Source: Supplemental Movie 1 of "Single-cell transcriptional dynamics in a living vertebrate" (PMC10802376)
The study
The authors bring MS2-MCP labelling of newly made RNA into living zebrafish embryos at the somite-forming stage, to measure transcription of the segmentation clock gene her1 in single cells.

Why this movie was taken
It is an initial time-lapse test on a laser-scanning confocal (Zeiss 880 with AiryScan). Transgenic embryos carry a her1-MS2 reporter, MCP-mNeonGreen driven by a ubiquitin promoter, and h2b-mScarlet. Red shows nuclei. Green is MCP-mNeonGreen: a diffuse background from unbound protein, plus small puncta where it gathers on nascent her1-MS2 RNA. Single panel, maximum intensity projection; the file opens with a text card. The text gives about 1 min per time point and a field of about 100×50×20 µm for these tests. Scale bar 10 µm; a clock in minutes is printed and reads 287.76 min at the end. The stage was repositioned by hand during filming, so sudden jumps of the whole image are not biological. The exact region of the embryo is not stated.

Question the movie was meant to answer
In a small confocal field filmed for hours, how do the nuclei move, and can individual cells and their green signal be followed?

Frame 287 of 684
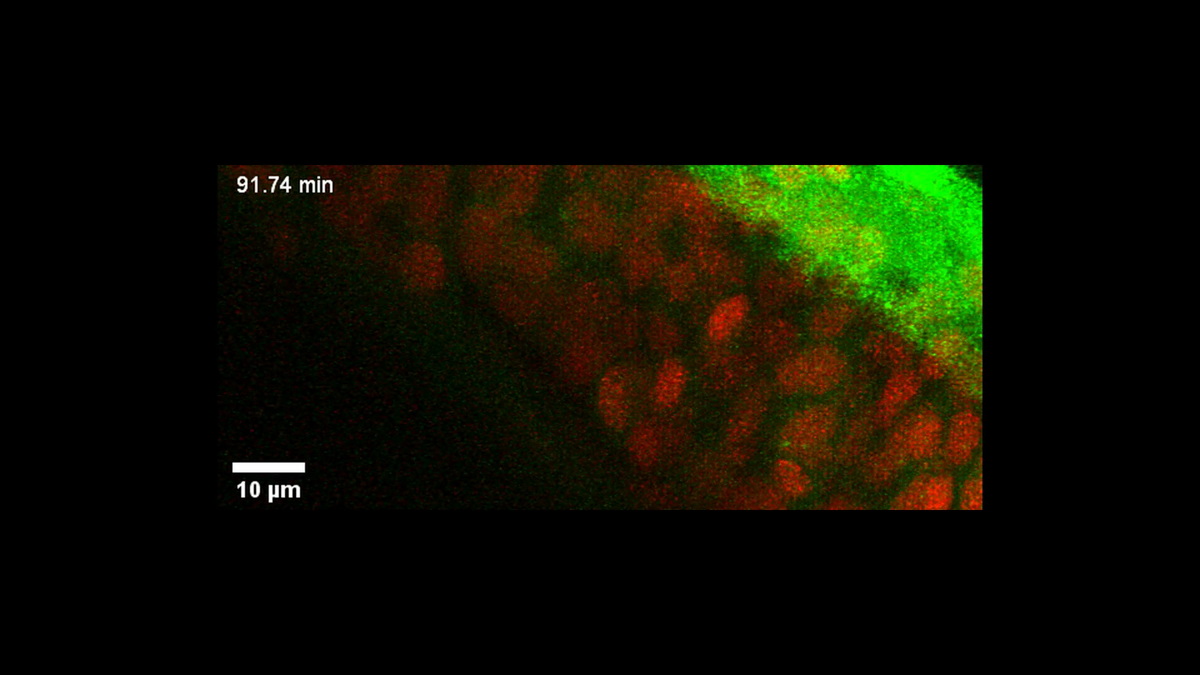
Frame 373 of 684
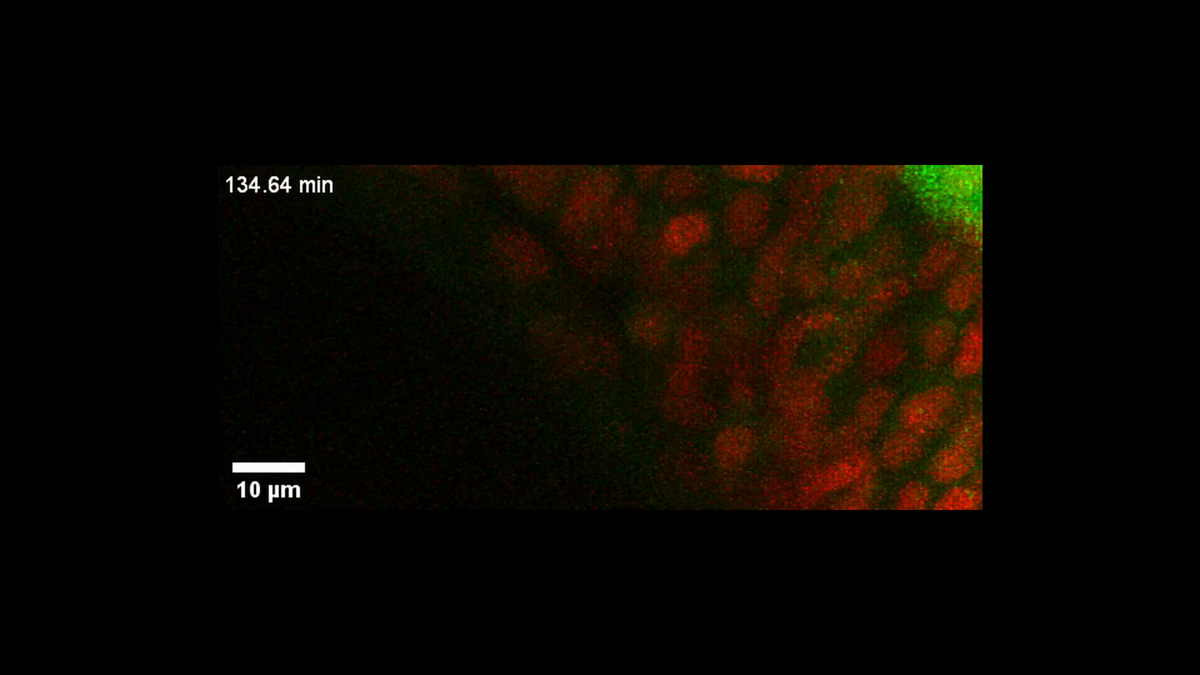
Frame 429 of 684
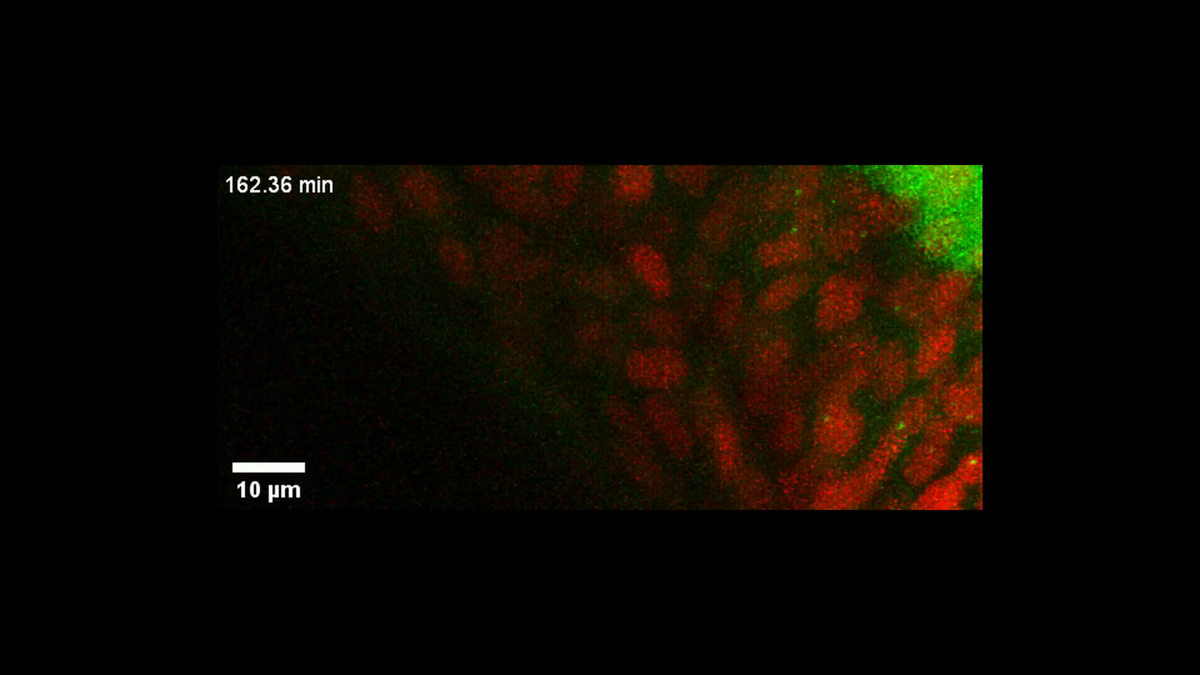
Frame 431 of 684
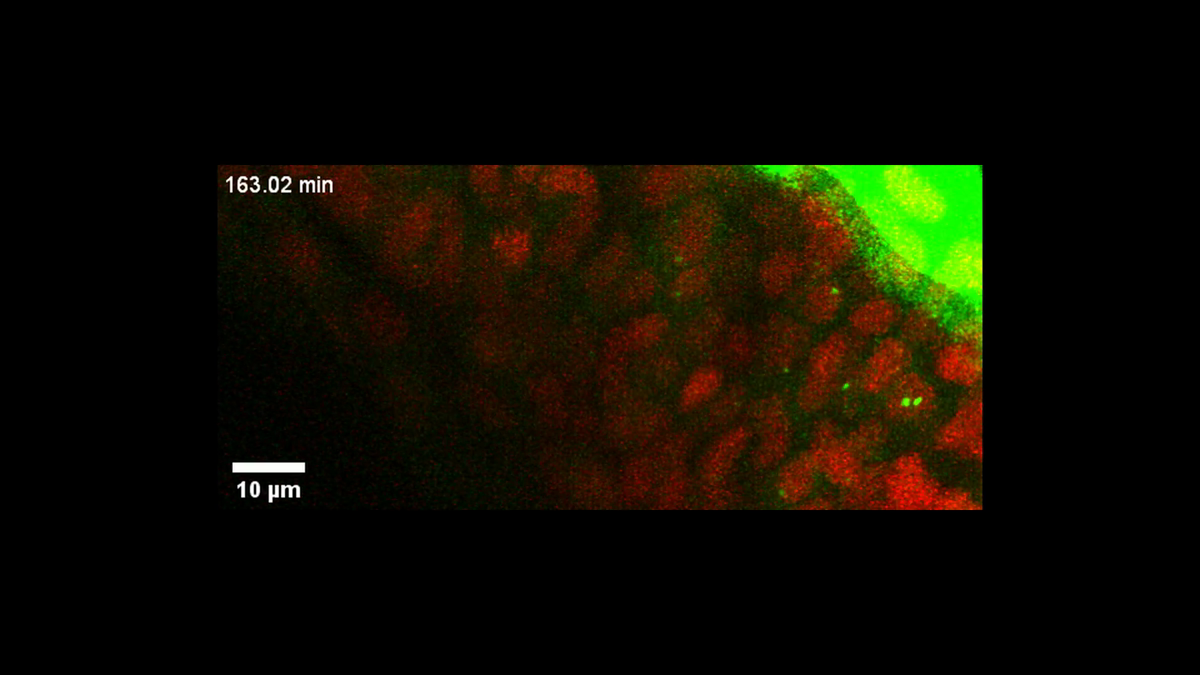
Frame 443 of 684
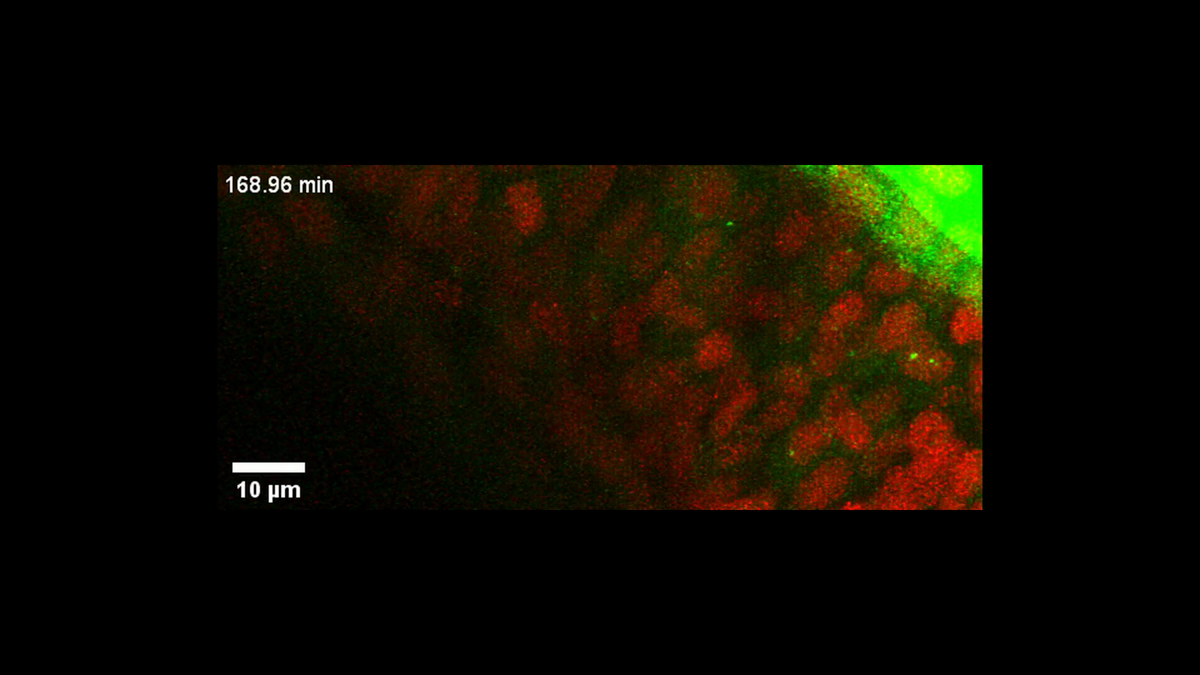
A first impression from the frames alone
Probable sister cells fire together after a long shared silence. Seen: both nuclei lack a convincing punctum for more than 30 min (only flickers after about 37 min). Both are on by about 113 min and they fade at about 123 and 129 min. Established: the clock usually cycles in roughly 30 min and neighbours are Delta-Notch coupled. Inference: sisters may inherit a common phase that survives nearly two hours, or may skip cycles together because repressor levels or chromatin state are inherited. Coupling alone or shared sampling depth could also explain it.

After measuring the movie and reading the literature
Sister cells fire together, but neighbours do too
Two probable sister cells in a zebrafish embryo were both transcribing a clock gene about 115 minutes after their division, but some unrelated cells nearby matched each sister more closely and the sisters' earlier activity did not match, so this one pair gives no evidence for a shared inherited rhythm.

First, the limits. An inherited phase needs many sister pairs, full-depth stacks and a Notch block; none can be had here. There is one pair, in one movie.

Zebrafish presomitic cells transcribe her1 in bursts repeating with the segmentation clock. The first reader saw two bright nuclei, probably daughters of a cell dividing at the start, both firing near 115 min after what looked like a long shared silence.

The lineage is plausible. A condensed plate and a condensed patch about 11 µm away along its normal decondense in step into two bright nuclei. The split was not filmed.

The late burst is real in both nuclei: the upper is on from about 104 to 123 min, the lower from about 111 to 128 min, with stable spot positions. Both are dark at 69-103 min, about one cycle. The earlier history is not shared: the upper fired strongly at 24-38 min while the lower was near background, then stayed weakly on to about 68 min; the lower was weakly on at 50-56 min and then dark for about 55 min. Lower sensitivity in the deeper nucleus could exaggerate that difference.

I then compared the sisters with other pairs among 11 deep spot tracks. The sisters differ by 8 min in onset and overlap by 0.41. Of 14 non-sister pairs 10-20 µm apart, 5 are at least as close in onset and 3 overlap at least as much. Each sister has a non-sister at similar distance that matches it better than its sister does (1 and 2 min). The sisters nevertheless lie above the non-sister median (10 min, 0.15), so a modest effect remains possible.

The obvious alternative is the clock's travelling wave, reported in the paper at about 100 µm/h. A plane-wave fit gives 97 µm/h and predicts a 6.6 min lag, close to that seen, but it is weak: p = 0.05 with the pair included and 0.25 without. One cell 19-20 µm away fired at 88-99 min, during the pair's silence, and two cells 7 µm apart fired 27 min apart. One of the best matches may be a fragment of a longer burst. So co-activity of neighbours is seen; the wave, and Notch coupling, are inferred.

The paper shows similar silent intervals and bursts, though the lower nucleus's 55 min is longer than its usual inactive intervals. It has no sister analysis. In mouse stem cells sisters do show correlated transcription, with a contribution from local environment. The most relevant zebrafish paper, Delaune 2012, could not be opened.

Verdict: late co-firing confirmed; long shared silence only partly; inherited phase not supported.

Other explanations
Inherited sister phase lasting two hours (about 10%): for, joint dark interval and late burst, sisters somewhat above the non-sister median; against, A-only burst at 24-38 min, 7-8 min onset lag, 5 of 14 non-sister pairs as close.
Shared skipped cycle from inherited repressor or chromatin (about 5%): for, 34 min joint gap; against, it is about one cycle, the two nuclei entered it about 12 min apart, and deep spots across the field were also fewest at 79-88 min (1.8 per frame against 3.5 at 109-118), though n3, n4 and others began firing before it ended.
Depth or sensitivity artefact: for, confocal signal 'barely-detectable', red falls from 212 to 123 in A and 170 to 117 in B; against, both nuclei stay in view and later spots are detected at similar or lower red. It could hide weak transcription in the gap (about 10%) and could understate B at 24-38 min, which would weaken the A-only argument. Under 3% for the late burst.
Noise or bleed-through: rejected for the late burst, stable spot position in 93% of frames for both.

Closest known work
Nearest opened: PMC10802376 (source): same reporter, her1-MS2 bursts, silent intervals and wave; no sister comparison.
PMC6418128 (passages opened): mouse ES cells; sisters show correlated, synchronous transcription, non-sisters less, but still above randomised (more distant) pairs, so local environment contributes. Same control; different organism and genes.
PMC3500528 (Delaune et al. 2012): not in the open collection; title from a reference list. From memory, unverified: siblings after mosis-stage division oscillate more alike than other neighbours, with a protein reporter.
PMC4654481 (abstract and term search): loss of synchrony over 5-8 cycles without Notch; no sister data found.
PMC4803185 (abstract only): noisy autonomous single-cell oscillators.
Left as new: only a single filmed pair at the nascent-RNA level, which shows no demonstrated sister effect.

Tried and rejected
Tests the claim needs that could not be run: many sister pairs, full-depth 3D stacks, Notch-blocked embryos. Test run and inconclusive: plane-wave fit to burst times (p = 0.05 with the pair, 0.25 without). My first version said neighbours fire as an ordered wave; narrowed after that fit and after n3 (88-99 min, 19-20 µm away) was counted. Lagged correlation is too broad to give a phase. Failed scripts were redone. Loss of the nuclei from view and red bleed-through were rejected. Non-sister spots were taken as non-sister by position; their lineages are unknown.

